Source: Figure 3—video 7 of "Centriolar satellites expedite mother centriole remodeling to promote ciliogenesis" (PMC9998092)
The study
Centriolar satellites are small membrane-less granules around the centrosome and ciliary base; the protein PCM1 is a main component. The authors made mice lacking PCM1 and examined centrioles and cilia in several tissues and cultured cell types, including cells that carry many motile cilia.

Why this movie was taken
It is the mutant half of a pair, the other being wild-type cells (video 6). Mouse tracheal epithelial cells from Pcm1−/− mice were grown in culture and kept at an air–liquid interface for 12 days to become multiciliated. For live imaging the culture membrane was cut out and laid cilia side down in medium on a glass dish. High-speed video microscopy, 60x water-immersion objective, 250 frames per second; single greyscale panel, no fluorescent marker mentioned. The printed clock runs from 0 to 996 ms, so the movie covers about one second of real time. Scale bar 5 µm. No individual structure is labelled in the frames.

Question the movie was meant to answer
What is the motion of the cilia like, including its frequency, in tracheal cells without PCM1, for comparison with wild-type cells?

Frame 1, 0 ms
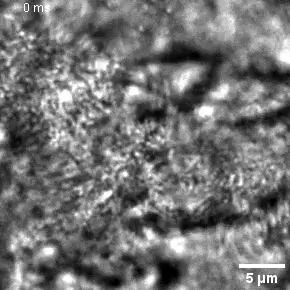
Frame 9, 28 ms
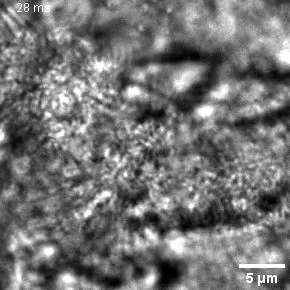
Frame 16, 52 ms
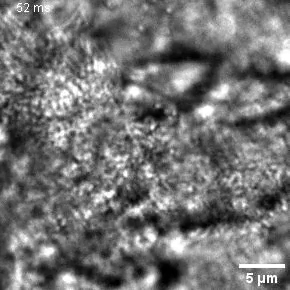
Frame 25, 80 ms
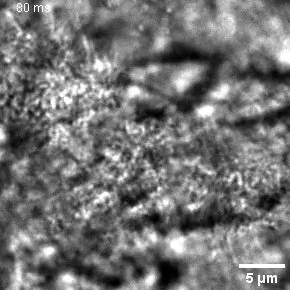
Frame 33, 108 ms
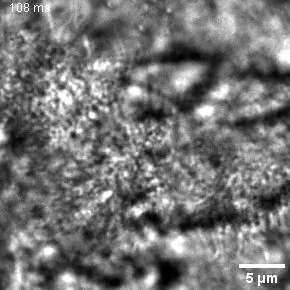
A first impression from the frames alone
Beat rate falls in steps between neighbouring ciliary groups and holds for the whole recording. Seen: the largest patch and bright bar repeat about every 105-112 ms and the comb group about every 155-160 ms, with intermediate rates between. According to the earlier measurements in the notes, the rate is nearly constant over several micrometres and then drops within 1-2 µm. Known: temperature and medium should be shared over this distance. Inference: each plateau is probably one multiciliated cell with its own pace, and neighbours are not entrained by the fluid. Less mature cells, a local mucus load or focal depth could also set the rate. Wild-type cells vary too, so this need not be a mutant trait.

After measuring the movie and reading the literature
Airway cilia micrometres apart beat at different rates
In this one-second film of mutant mouse airway cilia, zones a few micrometres apart keep different beat rates (about 9, 7 and 6 per second), but whether the rate drops in steps, one per cell, is not established, and the normal culture also varies.

First, what went against the claim. 'Falls in steps between groups' needs a step test with a realistic control, and that failed to separate the possibilities: a single step was the best description in 6 of 15 row bands, while simulated smooth ramps with moderate phase jitter gave 4-7 of 15 and true steps 10-15 of 15. Adjacent small blocks differed by more than 1 Hz in only 6 of 104 pairs, not above a uniform-rate simulation. My earlier evidence of two pixel populations at the border did not survive a mixture test, and my phase-locking comparison used a wrong null; done properly it is uninformative. A cell-border label and a longer film are needed and do not exist here.

What is seen: the rates differ. After removing 50 repeated frames, the left patches beat at 9.15-9.4 Hz, the middle at 7.25-7.85 Hz, and the right strip and comb at 6.3-6.45 Hz. In 6 of 6 zones the two halves of the film agree within 0.4 Hz, and the periods (108-112, 124-140, 156 ms) are confirmed by frame similarity. The first reader's periods are right. The 3.1 Hz range exceeds uniform-rate simulations with moderate jitter (0.15-0.75 Hz); strong jitter can reach it but fits poorly with the repeatability. The lower-left drop, 9.4 to 7.3 Hz, is the steepest; elsewhere the profile slopes, and a cubic does as well. Persistence is for 6-9 beats.

What is untested: the cause. Variation between cells or small groups is the simplest reading (about 0.55), but the middle zone is only 7.6 µm wide, at or below the small end of the stained cells, and the left zone is probably several cells, so 'one plateau, one cell' gets about 0.3. A smooth gradient or local load remains open. Absence of fluid coupling is not shown.

It need not be a mutant trait: the wild-type culture spans 9.15-11.4 Hz among the 9 of 19 zones that repeat. Mutant trachea has patches; the wild-type trachea's main patch is uniform. One field each does not allow a genotype comparison.

The paper already plots single mutant and wild-type cells over about 3-14 Hz and states normal frequency, without a map. Frequency patches tied to single cells are published for zebrafish nose. What is left as new is one mouse airway field with unequal rates: real, minor, of a known kind.

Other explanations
1) Smooth gradient with cycle-to-cycle jitter: for, 6 of 15 step wins against 4-7 of 15 for ramps, cubic as good; against, the lower-left drop (9.4 to 7.3 Hz) is steep in several bands. About 0.25.
2) Local load (mucus, or contact with the glass, as the membrane lay cilia side down): not testable here. About 0.12.
3) Uniform rate with strong jitter: for, a zone range of 1.3-3.65 Hz is possible; against, 6 of 6 zones repeat within 0.4 Hz. About 0.03.
4) Focal depth: second harmonic shifts with the fundamental. In zebrafish, patches agreed across planes. About 0.03.
5) Duplicate frames or display: the rates remain after removing duplicates. About 0.01.
6) Mutant-specific slow maturation: proteins reduced at ALI7 and recovered by ALI21, but beat frequency is reported normal and the wild-type field also varies; one field per genotype cannot compare them. About 0.01 as main cause.

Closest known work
PMC9940908 (opened, passages), the nearest: zebrafish nose and adult brain; heterogeneous beat rates organised in frequency patches; in the nose, stable over 10 min and across depth, and matched to single labelled cells. Same: different rates within one ciliated sheet. Differs: fish, longer films, cell labels. Left as new: only that rates differ over micrometres in 1 field of Pcm1-/- mouse airway culture.
PMC10394421 (opened, passages): frequency maps and distributions of human airway cultures; no step analysis in what I read.
PMC6467870 (opened, passages): finite coordination length in human airway cultures, changed by mucus.
PMC9998092 (source, opened): single-cell spread in both genotypes.
PMC8469815, PMC8008965, PMC11312401: search result only, not opened.

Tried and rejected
- My first report called the steps shown: withdrawn.
- Its phase-locking null (0.36) was labelled time-reversed but was a time shift that keeps same-rate pairs locked: invalid. With correct nulls the test is uninformative.
- Two pixel populations at the border: withdrawn.
- 'More steps in wild type' (19 of 80 vs 8 of 106): the main count is not above a uniform simulation, and the wild-type count depends on assumed jitter. No genotype comparison is made.
- 'Slow zones are cell-sized': corrected; the middle zone is at or below the small end of stained cells.
- The first ramp/step control lacked phase jitter and was too easy.
- Harmonic-sum map: half-frequency errors. A 4.6 Hz rate at y100-150, x248-270: weak signal.
- Cell borders in the averaged image: none found.

